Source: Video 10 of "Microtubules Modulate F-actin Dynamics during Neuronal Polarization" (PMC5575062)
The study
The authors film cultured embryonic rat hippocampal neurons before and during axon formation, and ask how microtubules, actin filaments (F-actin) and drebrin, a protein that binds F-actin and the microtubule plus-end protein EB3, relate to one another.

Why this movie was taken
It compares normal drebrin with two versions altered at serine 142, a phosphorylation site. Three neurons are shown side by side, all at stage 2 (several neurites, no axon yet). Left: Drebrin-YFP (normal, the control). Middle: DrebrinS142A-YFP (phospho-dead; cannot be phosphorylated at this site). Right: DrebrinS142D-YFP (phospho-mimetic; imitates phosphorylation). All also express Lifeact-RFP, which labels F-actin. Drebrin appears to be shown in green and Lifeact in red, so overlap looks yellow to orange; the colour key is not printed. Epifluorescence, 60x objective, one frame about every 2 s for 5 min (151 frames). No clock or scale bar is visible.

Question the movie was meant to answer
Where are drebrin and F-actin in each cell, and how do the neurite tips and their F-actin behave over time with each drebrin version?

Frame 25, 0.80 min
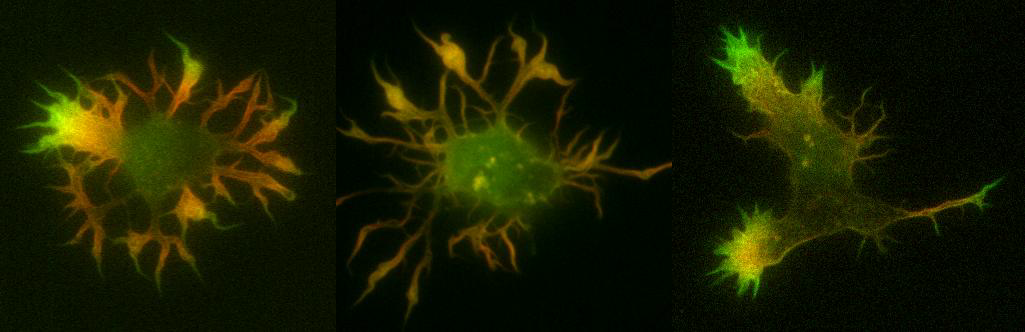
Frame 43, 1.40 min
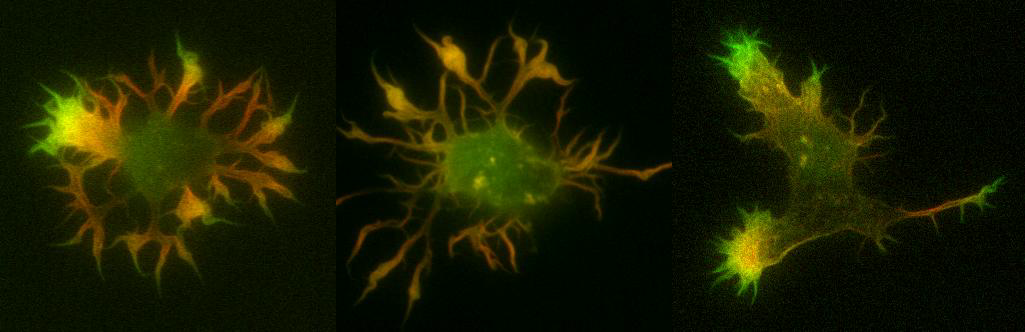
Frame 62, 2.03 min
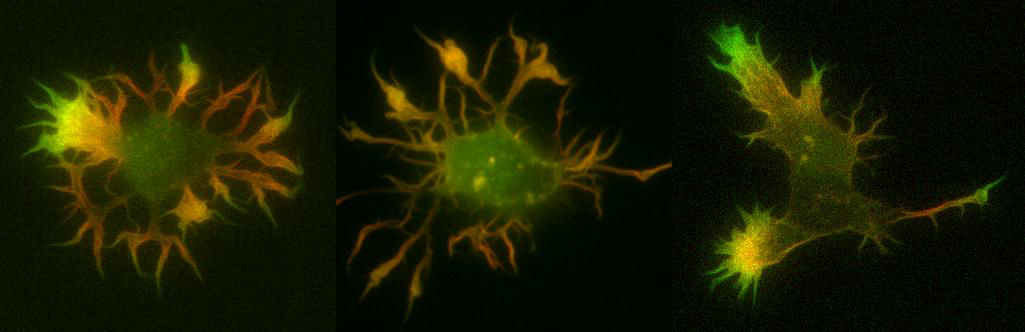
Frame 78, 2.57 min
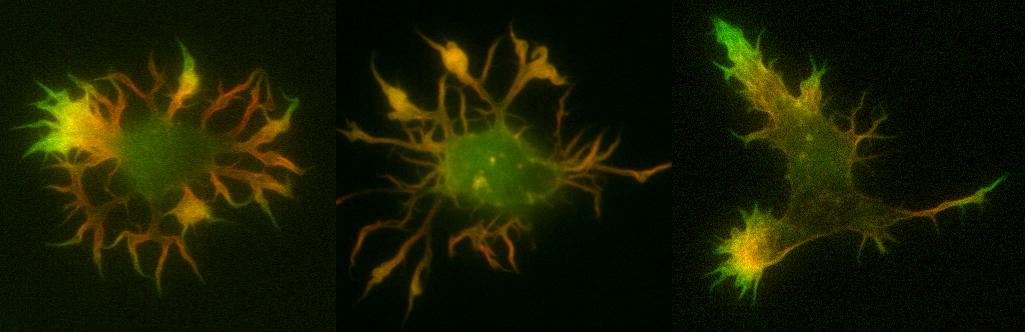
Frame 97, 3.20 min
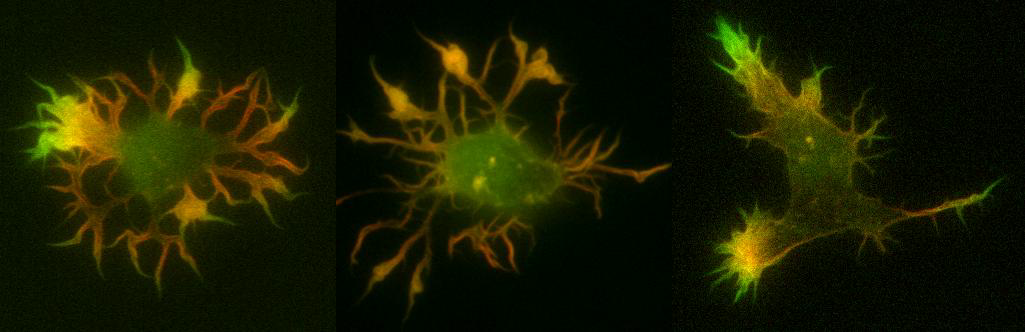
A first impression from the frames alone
The two somatic actin puncta may alternate rather than cycle independently. Seen: both sites stay nearly fixed, and their bright phases often oppose each other. The upper is strong and the lower weak near 1.0-1.13 min; the lower is stronger as the upper dims at 1.57-1.83; the upper flares at 3.0-3.4 while the lower is faint; the lower is gone by 4.23 while the upper persists. They overlap at about 0.8, 1.27-1.4 and 3.7-3.83, so any alternation is imperfect. Known: stage 2 neurons have intermittent somatic F-actin puncta near the centrosome that contain drebrin (PMC6893363). Inference: neighbouring sites might compete for a shared local pool of nucleator or monomer. The notes call the sites independent, and independence and competition predict different correlations.

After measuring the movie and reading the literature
Two flickering actin spots do not take turns
In the one neuron that could be tested, two spots of actin and drebrin in the cell body brighten and dim repeatedly, but over five minutes one does not tend to brighten as the other dims.

First, the limits. Everything rests on one pair of sites in one S142D neuron. Repetition in other S142D cells, a centrosome marker and any perturbation of the actin pool cannot be had from these movies, so cause and mechanism are untested.

What is seen: two bright spots in the cell body, labelled for both drebrin and F-actin, that stay in place while their brightness rises and falls. The panel drifts less than a pixel. Each site is a small cluster, and a third spot lights up after 4 min.

The first reader's moments are mostly correct. The upper site is high and the lower low to middling at 1.0-1.13 and 3.0-3.4 min, and the reverse holds at 1.57-1.83 min. But these are selected moments. Over 151 frames zero-lag correlation is +0.22 with mean intensity and 0.00 with peak intensity, and not unusually negative in either colour, after detrending or in either half. The sites are bright together 25-30% of the time against 24-25% by chance. Even the more lenient idea, alternation for part of the movie, fails: the most opposed 60 s windows are as chance gives, and at one site's peaks the other is not low. Correcting for sharpness and background leaves positive values (+0.35, +0.24), so focus is not hiding opposition.

Two results go against me. Peak traces reach -0.57 at a lag near 76 s (familywise p 0.043), although mean traces do not (p 0.25), and few such cycles fit in 5 min. The lower spot and the late third spot are anticorrelated (r -0.58, p 0.04), 1 of 10 pairs and a single switch. Neither is the proposed two-site alternation. Power is also limited: injected correlations of -0.7 were found in 98-100% of runs, -0.5 in 62-78%, -0.3 in about a third. Strong opposition is excluded in this pair; weak is not.

Elsewhere, 0 of 5 cells in Videos 3, 8 and 9 show general opposition between interior soma spots, nor do the S142A and normal-drebrin cells here, though several of those spots are weak or fast.

The source paper uses this movie for growth cones; Fig. 7 shows the cells but no soma timing. The nearest paper, PMC6893363, describes intermittent somatic puncta returning at the same place, containing drebrin, fewer and longer-lasting with S142D. The cell fits that, by inference. Only a null timing result from one pair is left as new, and the competition idea is not supported.

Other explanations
1) Competition for a shared local pool (reader). Needs negative r near zero lag, in several cells, and a pool perturbation. First test failed in 1 of 1 pair; the other two cannot be run here. About 0.04.
2) Delayed trade-off: peak traces reach r -0.57 at a lag near 76 s (familywise p 0.043), but means do not (p 0.25), and 5 min holds only a few such cycles. About 0.03.
3) Shared modulation (focus, expression, display) giving slight positive r. Lower site follows soma background (r 0.61) and a sharpness index (-0.45), upper does not (0.09, 0.04). Removing both leaves +0.35/+0.24, so they do not create the positive r; nor are they hiding a negative one. Real positive coupling remains possible but not significant. About 0.1.
4) Focus drift making two heights alternate: no alternation to explain, and the correction does not reveal one. About 0.01.
5) Hand-over from lower spot to a third spot at (816,123), bright only after about 4 min: r -0.58, p 0.04 and -0.62, p 0.048, same data; 1 of 10 pairs, a single switch. Not significant after correction, not excluded. About 0.03.

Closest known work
Nearest: PMC6893363 (opened, passages). Somatic F-actin puncta appear and disappear repeatedly at the same location; drebrin co-localises; Drebrin-S142D lowers puncta density to 0.39 of control and raises long-lasting puncta about 11-fold (5 S142D cells). Same: cell type, construct, spot behaviour, 2 s for 5 min. Differs: no pairwise timing test in the passages read. What is left as new is only a null pairwise result in one cell.
PMC5062568 (opened, passages): neighbouring podosomes in dendritic cells fluctuate together, distant pairs do not. Same test, other structure.
PMC6586355 (opened, passages): actin networks compete for a common pool; bead assay. Makes the idea plausible, not evidence here.
PMC10152149 (abstract opening only): limited monomer pool and network lifetime.

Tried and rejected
- Sub-spots: 9 of 10 pairs not significant, including both colours of L1/L2 with U1/U2 (r +0.15 to +0.49); L1-U3 negative. U1-U3 and U2-U3 are also slightly negative (-0.15, -0.22), not significant.
- My first report called the long-lag negatives noise without a test; a check gives peak p 0.043, means p 0.25.
- First cross-cell detector took edges and neurites, with r near +/-0.97 in two cells and 8.7% of 138 pairs nominally low, 15.9% high; discarded.
- Redone on interior maxima in 7 cells: median r of near pairs (<20 px) -0.10 to +0.09; over all pairs, near and far, 2-9% nominally low per cell. Highest low fraction: Video 8 (9%, far median -0.14) and S142A (8%). Spots weak in S142A, WT and Video 8 (median z 1.8), fast in Video 3 and Video 9 control (16 s autocorrelation 0.20, 0.11), so comparison is imperfect.
- First sharpness curve stepped at frame 11 as labels vanish; redone on frames 12+ with cell pixels.
- Ring shapes are at the limit of compressed video; not pursued.

